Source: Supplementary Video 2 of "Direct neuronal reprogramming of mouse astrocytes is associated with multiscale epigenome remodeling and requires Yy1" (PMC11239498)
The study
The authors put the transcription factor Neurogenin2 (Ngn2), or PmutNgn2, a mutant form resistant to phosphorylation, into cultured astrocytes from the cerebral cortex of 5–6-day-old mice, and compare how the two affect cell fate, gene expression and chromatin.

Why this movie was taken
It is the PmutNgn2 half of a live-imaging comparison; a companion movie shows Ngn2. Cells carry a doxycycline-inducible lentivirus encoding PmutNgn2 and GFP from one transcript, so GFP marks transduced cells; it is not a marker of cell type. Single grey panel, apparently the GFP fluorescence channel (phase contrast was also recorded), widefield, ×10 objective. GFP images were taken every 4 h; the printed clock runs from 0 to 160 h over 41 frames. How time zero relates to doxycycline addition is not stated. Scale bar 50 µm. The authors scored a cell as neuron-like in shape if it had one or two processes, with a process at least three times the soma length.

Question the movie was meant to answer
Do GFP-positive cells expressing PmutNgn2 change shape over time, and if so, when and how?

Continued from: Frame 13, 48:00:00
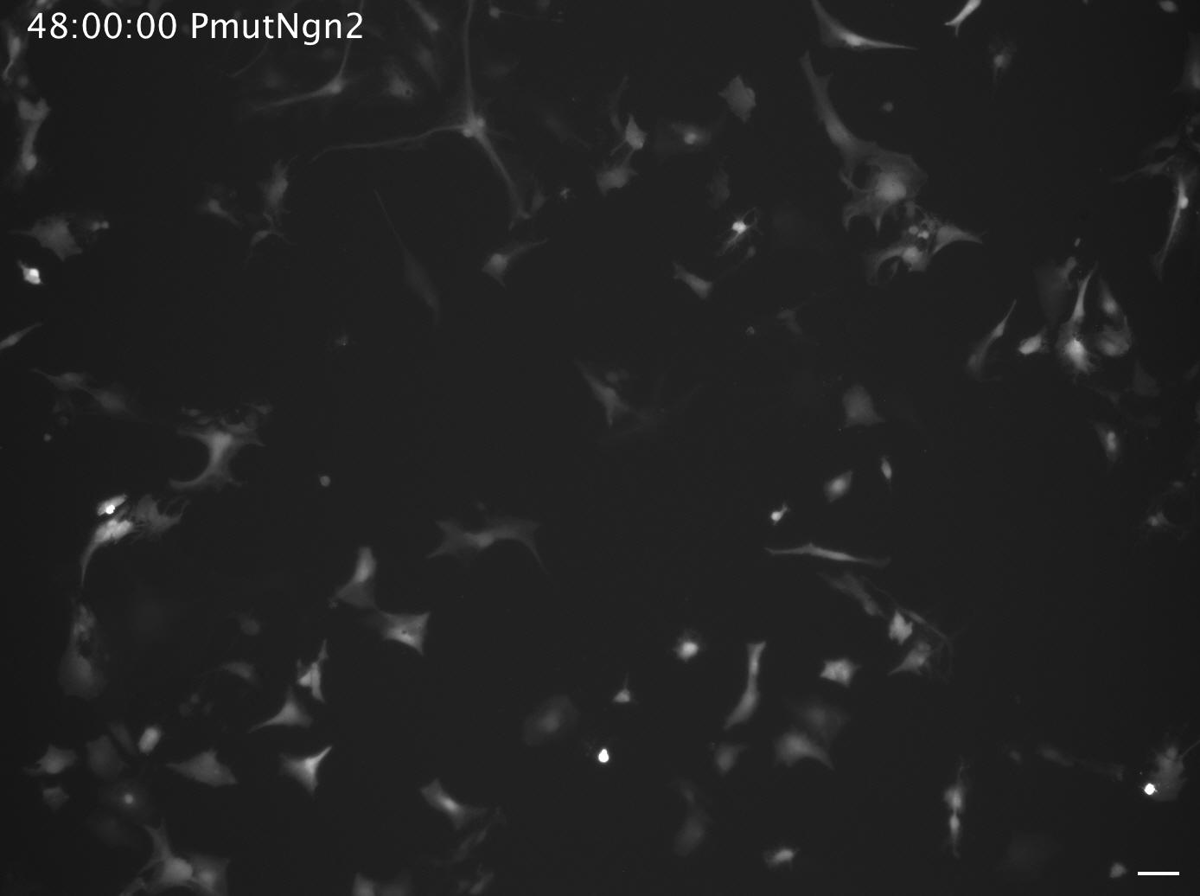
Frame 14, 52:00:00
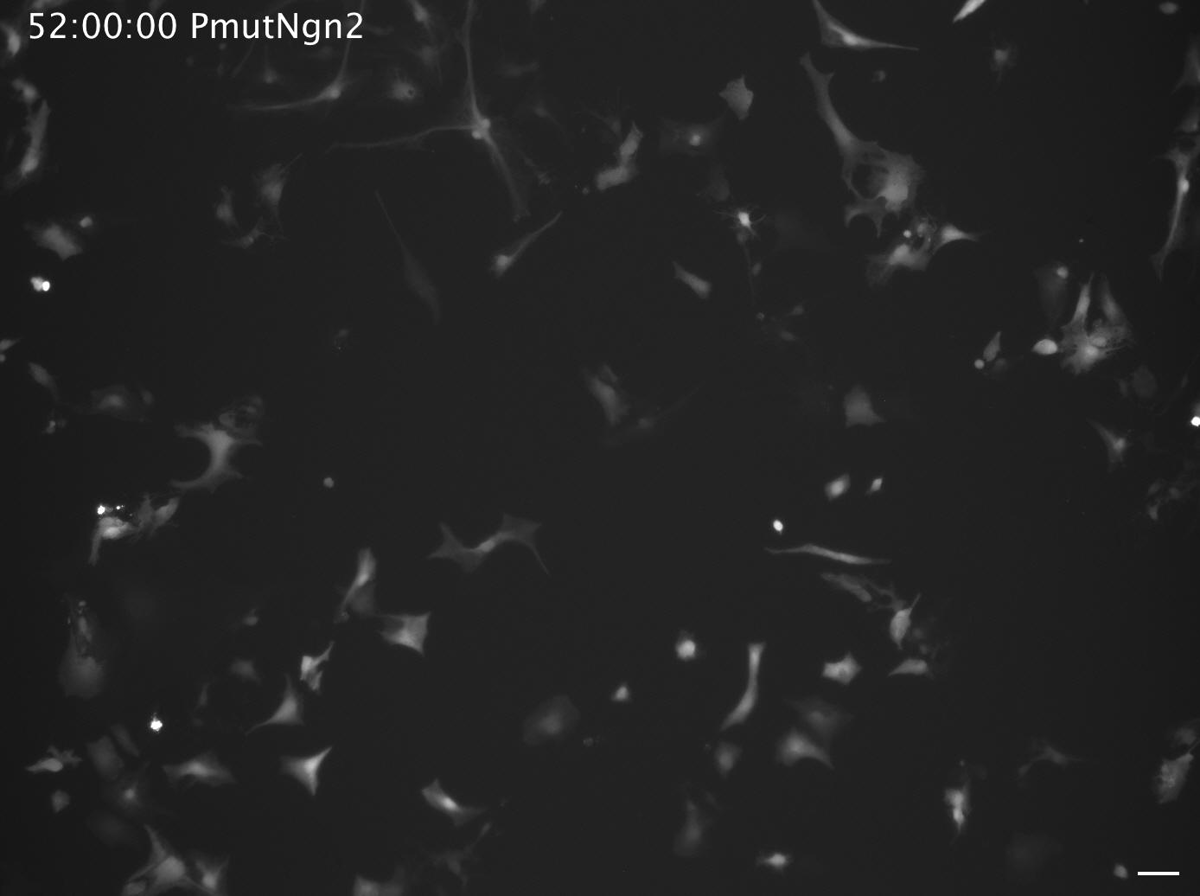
The transduced cells continue to die while survivors extend and withdraw processes, still without a shared neuronal shape. Both bright spheres left undecided at 48 h, near the lower centre and lower right, are gone without a clear daughter pair, favouring death and detachment. The sphere on the far-left knot has broken into small bright pieces, as in apoptosis, and a compact lower-left cell has become a new sphere whose fate is open.

In the upper centre, a small-bodied cell lengthens its single tapering arm to roughly three or more soma lengths, making it a new neuron-like candidate, though a migrating glial cell could look the same. Right of centre, the rod persists, but a long, faint strand below it disappears and the adjoining cells become smoother and more compact.

The earlier candidate toward the right edge now appears spread and ragged, further evidence against a stabilised neurite. The aligned lower-right bodies have drawn together, weakening my suggestion of division.

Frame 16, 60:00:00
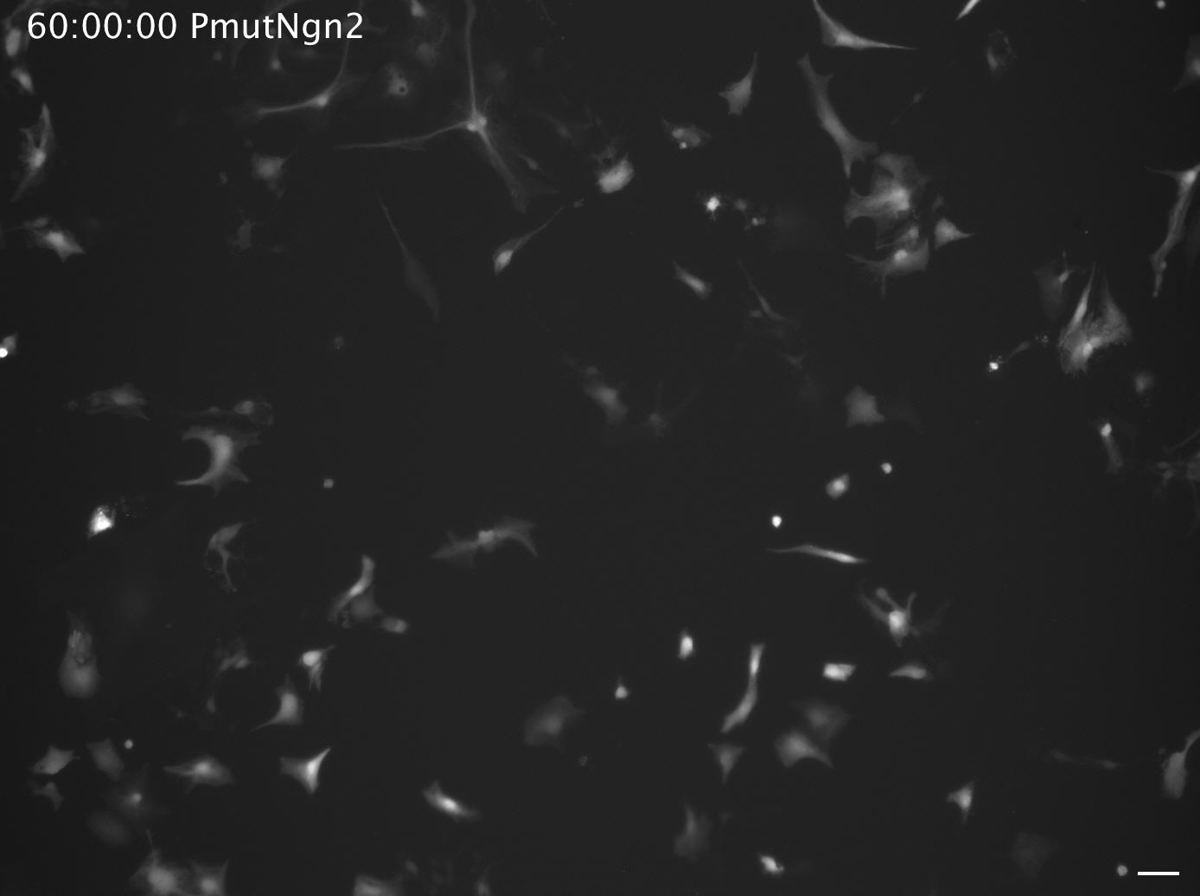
The transduced population is compacting further: many cells draw in their edges while others die, and a few keep one thin process. The upper-centre candidate has held its single arm through both 4 h steps, with a smaller, smoother soma and a thinner shaft, so it is now the more convincing neuron-like cell. The rod right of centre shortens and gathers a soma toward one end; below it, a cell pulls in to a bright soma with several short arms. Actomyosin contraction with microtubule-supported arms would explain these shapes, but neuronal identity is unproven.

A small cell with fine processes in the upper centre rounds by 56 h; at 60 h one intense round body remains, with separate small beads beside it. It may be dying, but the main body has not clearly broken up, and the beads could come from a neighbour's thin strand. The undecided lower-left sphere vanishes without visible daughters, favouring death. A broad cell left of centre becomes a sphere, then leaves only a small body, perhaps a survivor. Beside the shrinking far-left knot, a compact cell re-spreads into a ragged, branched form, so compaction is still reversible.

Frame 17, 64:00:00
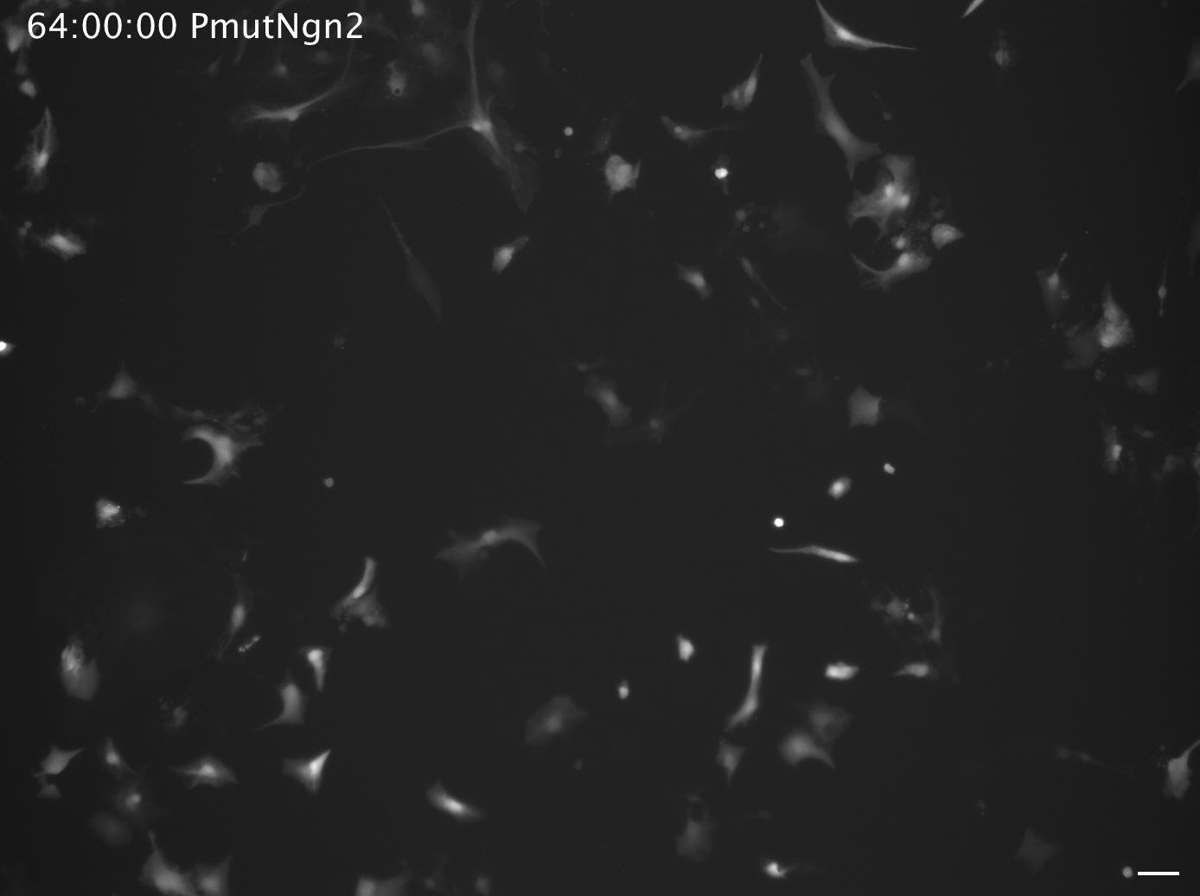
The transduced cells are still giving up processes as readily as they form them, so no stable neuronal shape has spread through the population. The upper-centre candidate I favoured at 60 h has withdrawn its long arm to a short stub on a compact soma, which corrects my view of it as the more convincing case; its microtubules had probably not been stabilised as in a lasting neurite.

Toward the right edge, a long, thick cell is gone, and a small soma with thin processes at both poles lies near its former lower end. It could be that cell after sharp contraction or a neighbour newly exposed, so it is only a new candidate. The nearby fan-shaped cells collapse into a smaller wedge, while the bright-bodied cell below the rod becomes dim and speckled, probably dying.

The rod persists, and the multiprocessed cell near the top extends a longer, thinner left arm. Many others stay broad.

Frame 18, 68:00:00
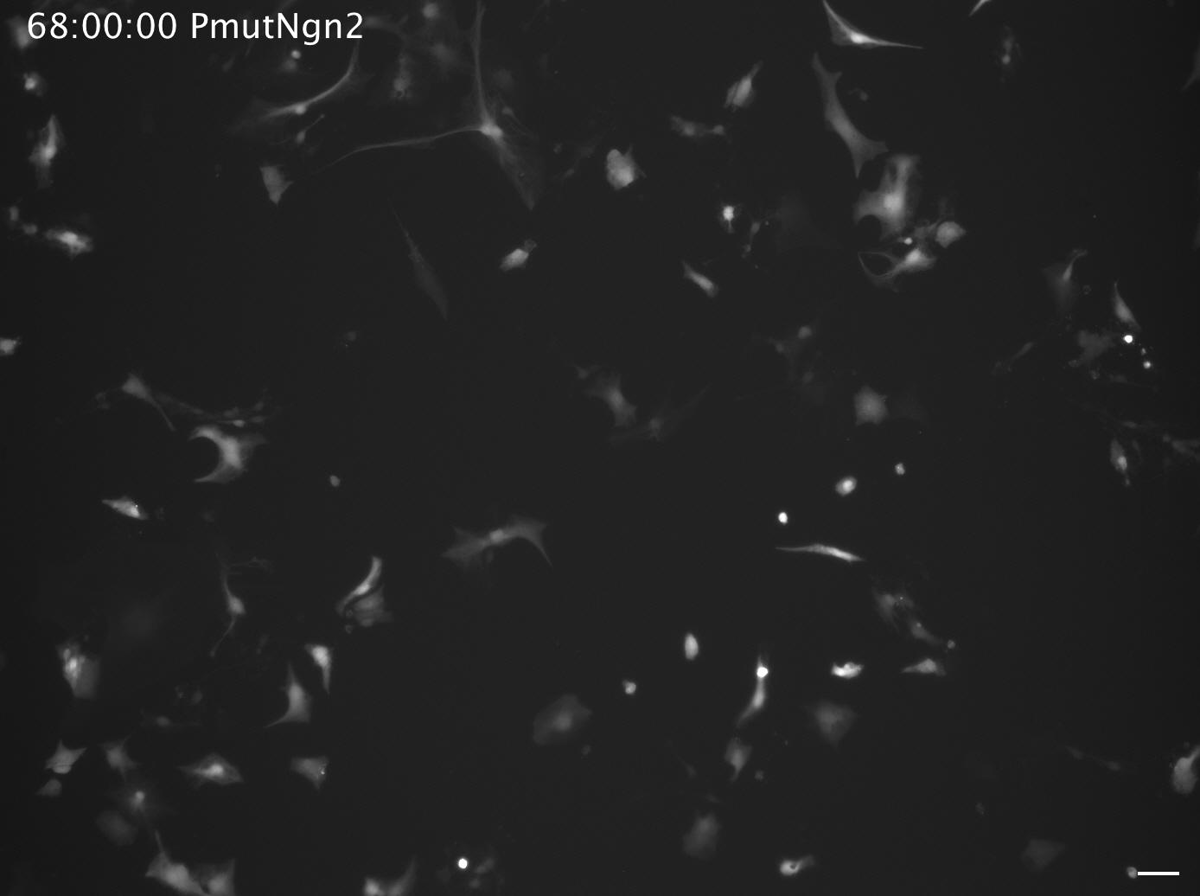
Some transduced cells are sharpening into a small soma with thin processes while neighbours round up or disappear, so outgrowth and loss still run side by side. Left of centre, a blurred spindle at 64 h now has a compact soma and two fine opposite processes, the upper one branching near its tip. Cell-body contraction plus microtubule-supported outgrowth could produce this neuron-like form, but one time point cannot show that it is stable. Above it, a small wedge-shaped cell sends out a single thin process, and a ragged cell narrows to a short spindle.

Near the lower centre, a bright elongated cell is gone and a very bright sphere lies close by, perhaps the same cell rounding up. Toward the right edge, the bipolar candidate is no longer where it was; a pointed spindle and several bright spheres now lie beside its former place, so migration and death are both possible. The rod and multiprocessed cell persist, and many others stay broad.

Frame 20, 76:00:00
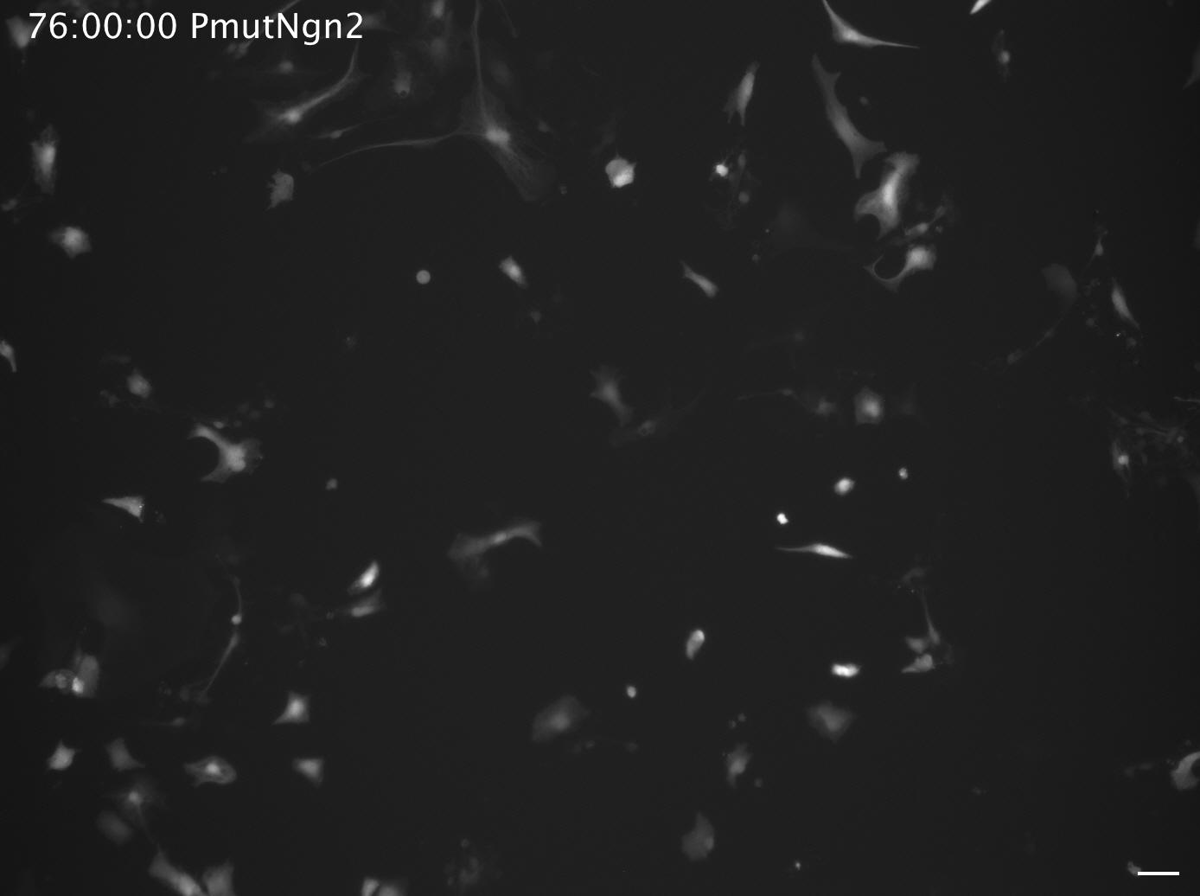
Small-bodied cells with long, thin processes are now persisting in more than one place while many neighbours retract or die. The bipolar cell left of centre has held two opposite thin processes through both 4 h steps. Its soma has shrunk to a small bead and its lower process has lengthened to well over three soma lengths, so it meets the authors' shape criterion. Toward the right edge, a second, dimmer cell shows a bead-like soma at 72 h and, at both 72 and 76 h, a fine beaded process well over 100 µm long that passes a broad neighbour. Microtubules probably support these shafts as the cell bodies contract, although shape alone does not prove neuronal identity.

Below the rod, the speckled cell I called probably dying first narrows into a strand; by 76 h a thin upright process rises there from small bodies. It may be remodelling instead, though the process could belong to its neighbour.

The wedge-shaped cell's new process is withdrawn. In the lower centre, a cell rounds up by 72 h and then leaves only specks, while the sphere near the bottom vanishes, both suggesting death. A faint spindle in the upper left shortens, then becomes a sphere whose fate is open.

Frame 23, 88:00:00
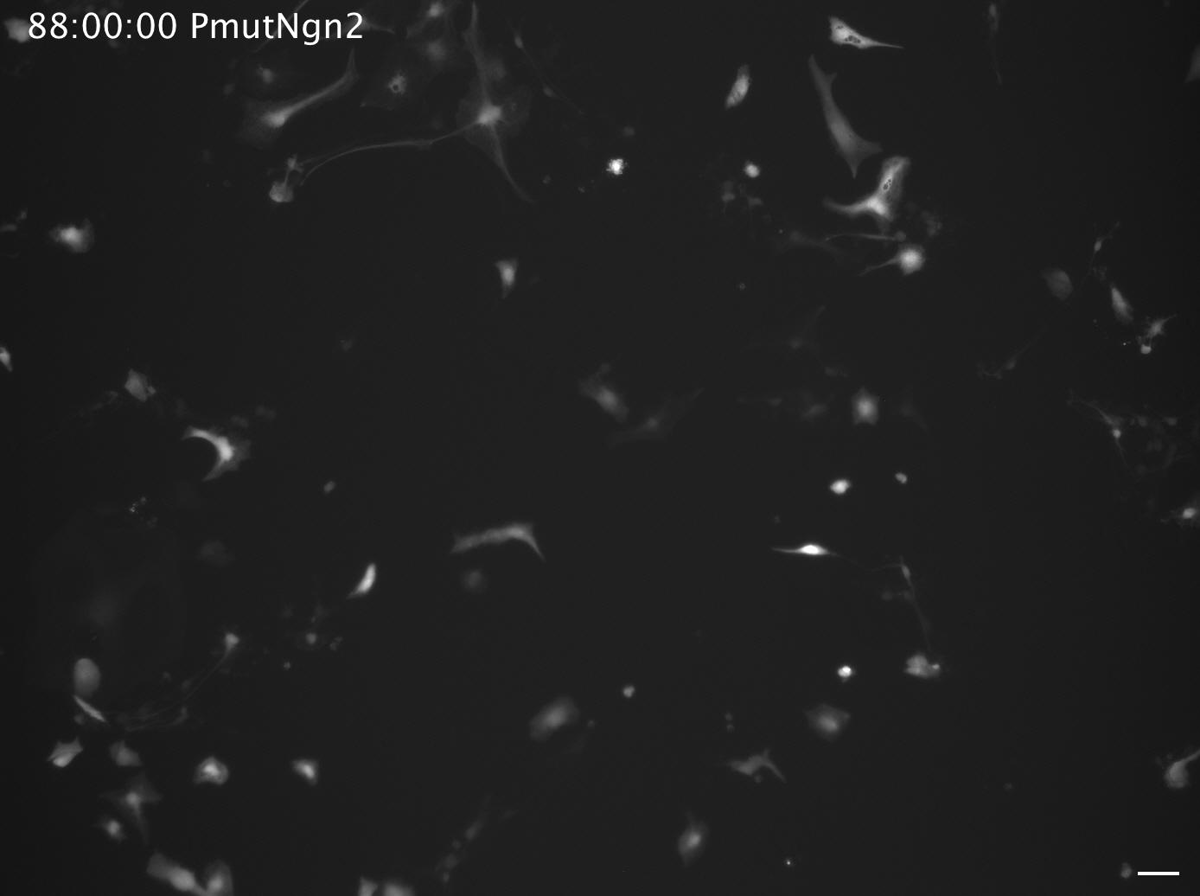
Transduced cells are being lost quickly while more of the survivors draw in to compact bodies with finer processes. Several adherent cells disappear within 4–12 h. A spindle in the upper centre and a far-left cell are each replaced by a very bright sphere at 80 h that is gone by 84 h, and a lower-left triangular cell follows. A rounded cell in the upper centre condenses into a blebbed remnant, as in apoptosis.

The bipolar candidate left of centre loses its upper process and becomes unipolar; its faint lower process persists at well over three soma lengths, perhaps with microtubules stabilising only that shaft. The right-edge cell stays bipolar, with one process over 100 µm long at 84 h. Below the rod, the upright process now proves to belong to a dim cell of its own: by 84–88 h a small soma sits along it, with one process running down to a brighter neighbour and another toward the rod, each near 100 µm. Several cells thus meet the shape criterion at once.

The multiprocessed cell gathers its lower fan into a thin process, and at the upper right a looped cell retracts to a compact soma and slender tail as a small body beside it shows a long, fine process. Broad cells remain, and neuronal identity is unproven.

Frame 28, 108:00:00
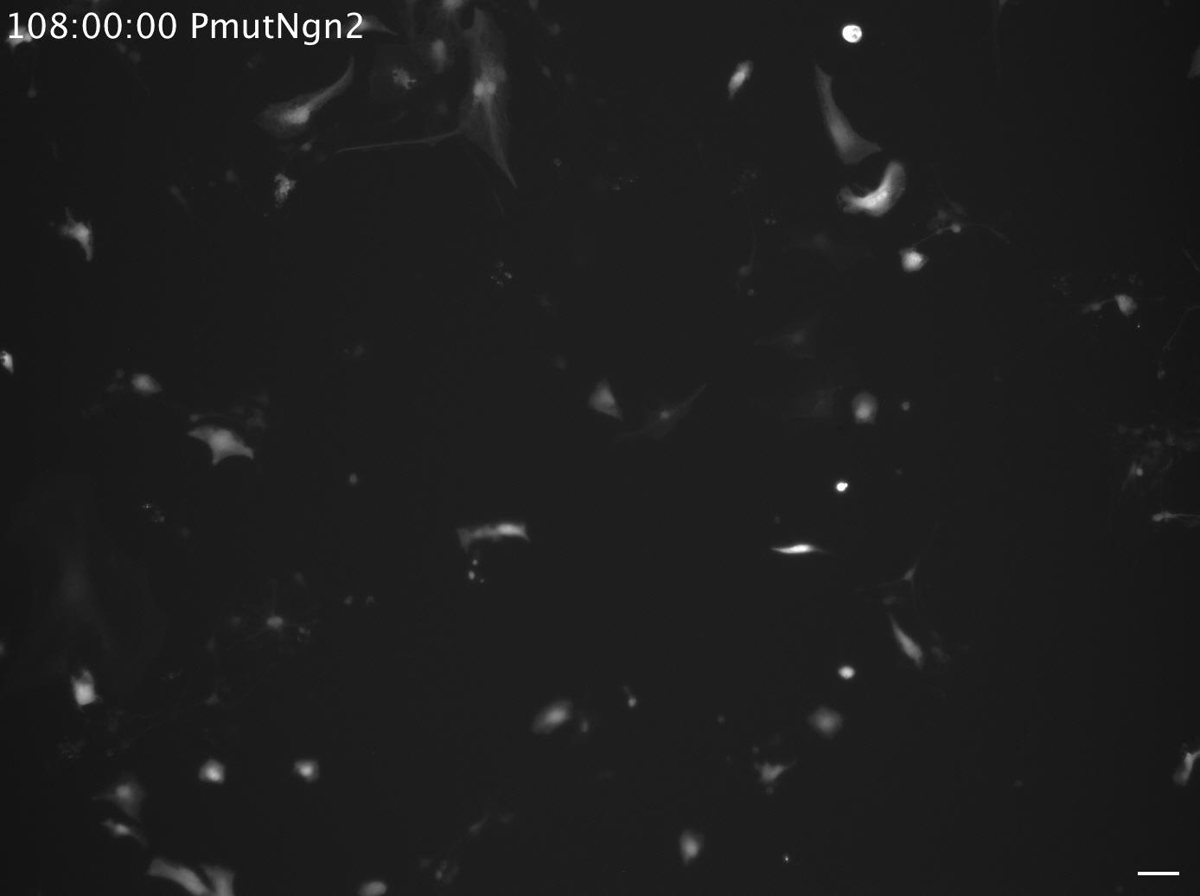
The transduced population is diverging: compact and broad cells keep dying, while several dim, small-bodied cells keep or grow long, fine processes. Below the rod, the small soma holds its thin processes and carries three by 108 h; the brighter teardrop beside it is a separate cell, more like a migrating glial cell. The right-edge bipolar cell holds a long process to 100 h, then shortens it. At the upper left, two faint small somata begin to send out fine processes by 104–108 h, and right of the upper centre a small soma shows one about 85 µm long at 108 h. Microtubule-supported outgrowth would explain these, but shape does not prove neuronal identity.

The candidate left of centre changes pattern. Its soma moves away from the long process by 92 h, the shaft thins, and by 104–108 h several short, fine branches radiate from it, so it no longer meets the one-or-two-process criterion.

The multiprocessed cell's left arm draws back and its central shaft broadens, while the left-side crescent refills, both glia-like. A wedge-shaped cell in the upper centre compacts by 96 h, then lies in pieces at 108 h, suggesting apoptosis. The bright spindle near the lower left and a triangular cell vanish between 104 and 108 h. A tapering cell near the top right becomes a sphere of uncertain fate.

